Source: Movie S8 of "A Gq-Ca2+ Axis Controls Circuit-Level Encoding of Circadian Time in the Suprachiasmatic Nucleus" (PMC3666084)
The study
The authors culture slices of mouse suprachiasmatic nucleus (SCN), the brain's circadian clock, from 4 to 6 day old pups. They use viruses to add designer receptors (DREADDs) that switch on one G protein pathway when the drug CNO is given, and image clock reporters over days.

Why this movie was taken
To follow where in the slice a clock gene reporter is active, before and during Gq activation. The slice carries Cry1-luc, a luciferase reporter of Cry1 transcription (bioluminescence, magenta), and a lentivirus encoding the Gq receptor hM3DGq with mCherry (not displayed). The white spot is the computed center of luminescence, the center of mass of the signal in each frame. The label "CNO" marks frames with the drug (100 nM). Single panel; no clock or scale bar in the frames shown. Center of luminescence analysis used 30 min resolution.

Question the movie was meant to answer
How do the Cry1-luc signal and its center of luminescence behave over time, and does anything differ with CNO present?

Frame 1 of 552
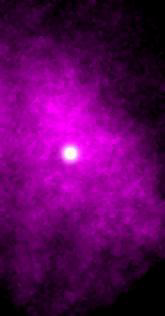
This slice holds the SCN clock as a network of neurons and glia, each running a transcription loop: CLOCK and BMAL1 drive *Per* and *Cry* genes, whose proteins then build up and repress that drive over about 24 hours. Cry1-luc reports the *Cry1* arm of this loop, so its light follows recent *Cry1* transcription, smoothed by the lifetime of luciferase. In other SCN slices, coupling through peptides such as VIP keeps the cells rhythmic together but not in exact phase, so activity sweeps across the nucleus as a daily wave. The center of luminescence condenses that wave into a path. hM3DGq lets CNO activate Gq, and so phospholipase C, calcium release and PKC, testing whether this pathway can reset the ensemble or change its spatial order.

No CNO label is present, so this is the baseline state. *Cry1* is being transcribed across much of the nucleus, but unevenly: reporter output is strongest in a central patch and weaker toward the two ends. The center of mass lies beside that patch, pulled away from it by the broad, dimmer activity in the rest of the tissue. The gradient could reflect phase differences, cell density or expression strength. One frame cannot separate these, or show whether *Cry1* is rising or falling.

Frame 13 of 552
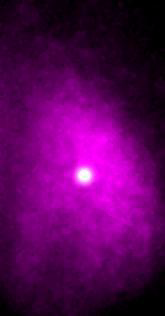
*Cry1* activity is moving through the slice as a phase wave under baseline conditions, with no CNO label. Cells in the first bright patch and toward the upper end and adjoining side lose reporter output relative to the rest, while cells along the opposite flank and further down become the strongest. The center of luminescence follows them, moving steadily at first and barely at all over the last few frames, as the new bright zone settles along that flank. Fixed differences in cell density or expression cannot move like this, so phase differences now explain at least part of the gradient in the first frame.

Earlier-phased cells are probably already repressing *Cry1* while later ones are still transcribing it, their order held by network coupling. If the upper end is dorsal and the fading side medial, this matches the dorsomedial-to-ventrolateral sweep known from other SCN slices. The signal also becomes less grainy, which may mean total output is rising, but unknown display scaling leaves that open.

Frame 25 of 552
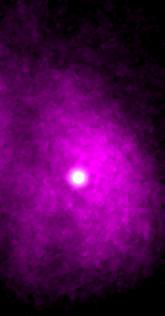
The *Cry1* wave is probably passing its crest and beginning to decline, still without CNO. Cells at the upper part of the bright flank lose reporter output first, so the strongest zone shifts further down that flank. The center of luminescence drifts slightly downward, then turns back toward the opposite, early-fading side and speeds up over the last few frames. That turn comes as the tissue on that side, including a patch at its margin and cells lower down, gains brightness relative to the flank.

The return of grain fits falling total light, perhaps because CRY and PER repression now reaches the later-phased cells. If the display is rescaled to each frame, the relative gain could come from the flank falling toward a steadier background, or from early-phased cells starting their next *Cry1* rise. The marginal patch is set apart by a dimmer band, so it may be a distinct group of cells. If frames are 30 min apart, this interval lasts about 6 hours.

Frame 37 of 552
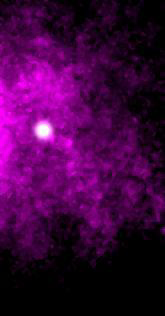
The slice is probably passing through its *Cry1* trough, with early-phased cells starting to lead the next cycle. Cells along the late flank lose output from its upper part downward, leaving its lower end as the last strong zone before that also fades. Meanwhile the margin opposite strengthens, followed by a cluster in the upper part of that side, the region that faded first in the previous wave. Grain keeps increasing and the glow draws in at the lower end, consistent with low total light under a rescaled display.

The center of luminescence climbs steadily toward these early cells, then jumps over the last few frames. Near a trough, a small rise in a few cells can outweigh the rest, so this need not mean faster signalling between cells. Slower decay there could also contribute, but the emerging upper cluster favours renewed transcription over a steady background. The margin now merges with that cluster, weakening the idea of a separate group. No CNO label appears, so this reversal is baseline behaviour.

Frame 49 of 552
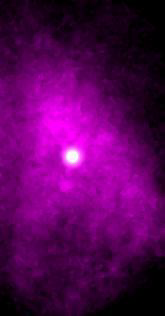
The SCN has begun its next *Cry1* wave and come nearly full circle under baseline conditions, with no CNO label. The early cluster in the upper part of the slice first becomes dominant, then the strongest zone spreads from it toward the middle of the nucleus. Cells along the late flank and at the lower end regain output afterwards. The center of luminescence climbs briefly, turns, and then moves steadily down and toward that flank. Grain gives way to smooth glow, consistent with total *Cry1* output rising from the trough as CRY/PER repression lifts, probably earliest in the upper cells.

The central patch with the center beside it resembles the first frame, 48 frames earlier. At 30 min per frame that is about 24 hours, so both timing and spatial order appear to repeat. The opposite margin fades relative to the cluster as the glow smooths, so it may be weakly rhythmic tissue that stood out only at the trough, though very early-phased cells remain possible.

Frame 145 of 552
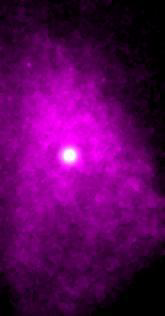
The SCN keeps its *Cry1* rhythm and spatial order at baseline: two cycles on, with no CNO label, the upper-central cells again lead and the center of luminescence has returned almost to the same place. It was there at frame 97 too, so the wave repeats about every 48 frames, or roughly 24 hours if frames are 30 min apart.

The latest cycle follows the same order. *Cry1* output passes from the upper cells to the late flank, where the center lingers, then fades there as the opposite margin and upper cells come to the fore, carrying the center quickly up and back around. Cells running independently would probably drift apart, so this repeat favours a phase order held by coupling, though the test is short.

The loop is not perfectly fixed, however. Its climb at the trough remains almost as tall, but its sideways reach has fallen by nearly half over three troughs, as the flank fades less deeply relative to the rest each time. That is a slow change in the slice or its reporter before any drug. The margin again stands out in the grainy trough and recedes as the glow smooths, supporting weakly rhythmic tissue there. This narrowing loop is the reference for judging Gq activation.

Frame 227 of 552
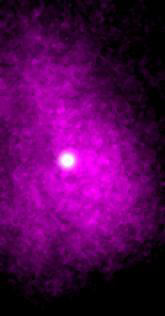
The SCN is still on its baseline loop, with no CNO label, and is again falling toward a *Cry1* trough. The late flank remains strongest, mainly in its lower part, while grain returns and the upper tissue regains relative brightness. The center of luminescence has started its quick climb, after lingering near the flank for about 18 frames of smooth glow.

This state closely matches the one 48 frames earlier. From there, the upper cluster took over within about 6 frames, then *Cry1* activity spread through the central SCN to the flank. The swing between smooth crest and grainy trough has also been almost the same in each completed cycle, so there is little sign of the whole rhythm running down. The period and phase order have held for over four cycles, strengthening the case for coupling. The main change is at the opposite margin, which stood out much less at the last trough than at the three before.

The uneven pace probably reflects the balance of output: late-phased cells hold the center near the crest, then lose influence as CRY/PER repression deepens. At low total light, a small early rise or residual signal above can shift it quickly, so the present climb does not yet prove renewed transcription.

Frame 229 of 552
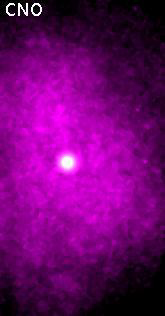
CNO is now present, so Gq signalling can begin in hM3DGq-expressing cells, but it is too early to say that the clock itself has responded. With the first labelled frame, 228, the late flank abruptly loses its dominance: upper-central cells become about as bright as the flank, and dim tissue at the lower end and sides stands out more. This pattern persists in the next frame. The center of luminescence barely moves, because the gains lie on both sides of it, and its quick climb pauses.

Grain, which had been increasing up to the last drug-free frame, begins to soften, although total *Cry1* output was about to reach its trough anyway. In cells with the receptor, CNO could raise calcium within minutes. Calcium acts through CREB on the CRE sites of *Per* genes; *Cry1* is driven through E-boxes rather than CREs (PMC4065364), so a *Cry1* response should be indirect and slower. A slice-wide change in one frame is therefore too fast for new transcription and luciferase build-up. Handling, refocusing, a recording gap or rescaling probably contributes, especially as the tissue shifts slightly in the same frame and its visible edge moves outward. Upper cells were already due to gain relative to the flank, so the test is whether the next loop departs from baseline.

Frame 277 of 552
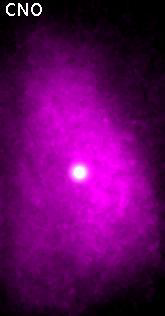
The SCN does not fall into its usual *Cry1* trough. Instead, output rises soon after CNO appears and climbs to a high, long crest, so Gq activation has probably raised *Cry1* activity without stopping the clock or reversing its phase order. Grain shrinks from the first labelled frames, reaches the baseline-crest level about 5 hours ahead of schedule, and becomes the finest in the movie so far near frame 257. That crest is about 50 frames after the last, or 25 hours at 30 min per frame. Upper-central cells lead early, then activity spreads through the center to the late flank, which stays strongest before grain starts to return.

The center of luminescence abandons its climb. It sinks below its baseline range while moving toward the flank, then drifts back upward. The lower end keeps brightening relative to the rest until about frame 241 as total light rises, so low light at CNO onset cannot explain its prominence; only the side margin fades straight away.

CREs on *Per* genes are the direct target of calcium and CREB, so the extra *Cry1* output probably reflects a shifted loop or weaker repression. Grain is only an indirect guide to light, and fresh medium, refocusing or a changed exposure at drug addition could also raise the crest.

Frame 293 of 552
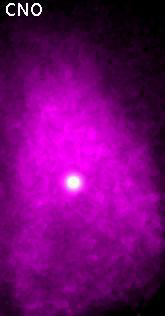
The SCN reaches its first full *Cry1* trough in CNO, and it is shallow and late. Grain returns only modestly, to far less than at any baseline trough, and is greatest near frame 287, about 9 frames (4-5 hours at 30 min per frame) behind the baseline schedule. The network keeps cycling: reporter output along the late flank fades relative to the upper-central cells, which match it by about frame 285 and lead by frame 289. On the baseline schedule that switch was due near frame 278. Their lead is slight and lasts only a few frames.

The center of luminescence makes only a small climb, moves sideways, then turns down increasingly fast as the lower tissue gains relative brightness. The large upward excursion of the baseline trough is missing. Since total light stays well above a baseline trough, the simplest reading is that the flank and lower cells no longer switch *Cry1* off deeply enough to leave the upper cells dominant. Gq signalling may be weakening repression, or cells may be peaking at more scattered times so that some are always active; the slice-level signal cannot separate these. Handling at drug addition could account for part of the delay, but less easily for the shallow trough.

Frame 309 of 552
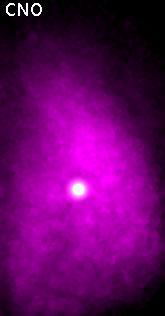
The SCN is carrying its second *Cry1* wave in CNO across the nucleus, so Gq activation has still not abolished the rhythm or the order of its cells. Reporter output in the early-phased upper and adjoining side cells fades relative to the rest, while the strongest zone passes through the center to the upper and middle parts of the late flank, which overtakes the center near frame 306. Grain softens again, so output is rising toward a crest, but from a trough that was never deep: the change in grain is small beside the swing seen in every baseline cycle.

Grain is still softening slightly at frame 309, where the baseline schedule would have placed the crest near frame 302, so total output is running a few hours late even though the flank takes over close to its expected time. The center of luminescence stops descending, then drifts only slightly toward the flank and nearly settles, lower than it sat at any baseline crest.

Lower tissue, including the side opposite the flank, stays fairly bright as grain recedes, so low light does not explain it. More cells in the lower SCN are probably keeping *Cry1* on through the cycle, by weaker repression or scattered phases, and they hold the center back.

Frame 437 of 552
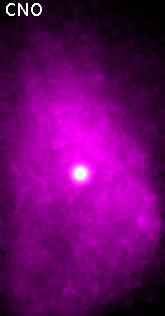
The SCN is still running its daily *Cry1* wave after more than four days in CNO, at 30 min per frame, but the wave moves the balance of activity less than at baseline. In the latest cycle, activity passes from central cells to the late flank by about frame 407 and lingers there, and the upper-central zone leads again by about frame 431 as a little grain returns. The original early cluster, higher in the nucleus, brightens on time each day but has not overtaken the flank since about frame 341, so the wave now shuttles mainly between center and flank. The center of luminescence traces a narrow loop, sinking and then climbing slowly without the large baseline excursion.

Crests and troughs of grain recur every 47-49 frames, about 24 hours, but 6-9 frames behind the baseline schedule. That suggests one delay of roughly 4 hours near CNO onset, with little lasting change in period. The lower and opposite-side tissue is now dimmer relative to the rest and the center sits higher.

Grain varies little between crest and trough, and less in the latest cycle, so total *Cry1* output is swinging weakly. Sustained Gq signalling desynchronises cellular calcium rhythms and reprograms the wave in other SCN slices (PMC4065364), which would flatten the sum in this way. Culture ageing could contribute.

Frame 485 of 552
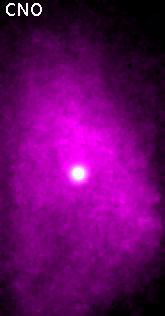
The SCN has completed one more *Cry1* cycle, roughly 24 hours at 30 min per frame, and is back in almost the same state, still in CNO. The rhythm and its phase order persist, but its swing is still shrinking. Activity spreads from the central cells to the upper and middle late flank, the flank's lower cells brighten along with it, and the upper-central zone leads clearly again by about frame 477. The center of luminescence sinks early, then climbs slowly along a narrow, mostly vertical path that covers only about a quarter of the baseline height, less than in the cycle before.

Grain changes only slightly between crest and trough, again less than one cycle earlier, so total *Cry1* output is flattening slowly rather than holding at a fixed amplitude. The crest near frame 454 and the trough near 478 keep the same delay of about 4 hours, which supports an early phase shift followed by a near-normal period.

Sustained Gq signalling probably lowers the amplitude of single cells or scatters their phases while coupling still orders them. The slow decline within CNO is also what an ageing culture or uneven reporter loss could add, and nothing here separates them.

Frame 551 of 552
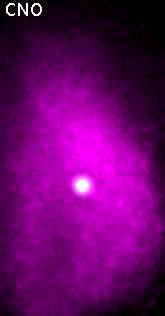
The SCN ends the movie still cycling, nearly a week into CNO at 30 min per frame, with its early-to-late cell order intact but very little swing. Its state broadly resembles that near frame 503, when output last crested, so the period remains near 24 hours. *Cry1* activity spreads from the central cells along the late flank, mainly its upper and middle parts, with the flank matching and passing the center near frame 505. Upper-central cells lead again by about frame 525, then the strongest zone contracts to a central patch as lower tissue gains, and by the last frames the flank has drawn level once more. The center of luminescence first sinks, climbs slowly until about frame 531, then sinks faster, with almost no sideways travel.

Both handoffs, flank to upper-central and back, run about 7-8 frames behind the baseline schedule. The network as a whole is therefore about 4 hours late, with no clear sign that flank and upper cells have separated further in time. Grain now differs little between crest and trough, so the remaining rhythm in total output is weak.

Gq signalling may have lowered cellular amplitude or scattered phases while coupling keeps the period and order. Without a CNO-free or receptor-free slice in view, culture ageing remains possible for the slow part of the decline.

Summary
SCN cells each run a loop in which CRY and PER proteins repress their own genes. Coupling probably holds the cells in a fixed phase order, so *Cry1* transcription crosses the nucleus as a daily wave. Times assume 30 min per frame. Each frame is displayed relative to its own brightest zone, so total output is judged only indirectly, from photon grain.

At baseline (frames 1-227, about 4.7 days), upper-central cells led, activity passed to the late flank, and the flank faded last. The center of luminescence traced a wide loop every 48-49 frames, about 24 hours. Its height barely changed, but its sideways reach halved before any drug. Grain showed a several-fold rise and fall in output, with troughs near frames 37, 85, 133 and 182 and almost no change in amplitude.

CNO appears at frame 228, as another trough begins. That trough is cut short, output rises to the highest crest of the movie (near frame 257), and later troughs stay far above baseline ones. Cycles continue to frame 551, over 6.5 days into CNO, about 4 hours late, with a swing that shrinks further. The early-to-late order survives, but the center's path becomes narrow, mostly vertical and on average lower. Gq signalling through calcium probably raised minimum *Cry1* output by weakening repression or scattering cell phases. CREB acts directly on *Per* rather than *Cry1* (PMC4065364), so the route to *Cry1* is probably indirect.

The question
The movie answers this largely. At baseline, the *Cry1* wave and its center repeat closely, with similar states at frames 1, 49, 97 and 145 and a large excursion at each trough (for example frame 37). In CNO, the wave continues at roughly 24 hours, but the center loses that excursion (frames 277-293): its vertical travel falls to under half of baseline, then to about a quarter by frames 437-485. The rhythm in total output also flattens, from a several-fold swing to less than two-fold. The change starts with the label. A review of this system describes the same kind of effect: Gq activation reprograms the *Per* and *Cry* wave through VIP signalling, and in VIP neurons it reduces amplitude, lengthens period and shifts the center ventrally (PMC4065364). This movie alone does not prove the cause, because no vehicle or receptor-free slice is shown. Handling and a small tissue shift accompany the first CNO frame. Ageing alone is unlikely: the companion slice kept deep troughs for seven cycles without a CNO label, although its rhythm flattened about 20 frames before its label appeared.

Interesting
1. The trough is lost within hours of CNO rather than gradually, and the next crest is higher than any before. Gq may first drive the loop up and then leave it with weak amplitude. I am fairly sure of the lost trough, less so of the higher crest, which fresh medium or a focus change could mimic. Calibrated single-cell traces with vehicle, receptor-free and washout slices would test it, and would separate low amplitude from scattered phases.

2. The delay looks like one shift rather than a lasting period change. Crests and troughs fall 6-9 frames behind schedule from the second CNO cycle on, then recur every 47-49 frames. Averaged from the last baseline crest, that gives about 24.7 hours per cycle, so a short record could read it as a longer period. Upper cells and flank hand over with similar delays by the end. In neonatal slices, medium exchange alone can delay a *Bmal1* rhythm without changing period (PMC6170461), so a vehicle control is essential. Confidence is moderate.

3. The margin opposite the flank stands out at the first three baseline troughs, less at the fourth, and recedes each time. It could be weakly rhythmic SCN edge or neighbouring tissue, or very early-phased cells. Allowing for the low total light at troughs, its own output dips much less than the flank's and does not peak early, which favours weak rhythmicity. Unscaled traces there, followed by staining for AVP, VIP and glial markers, would confirm this.

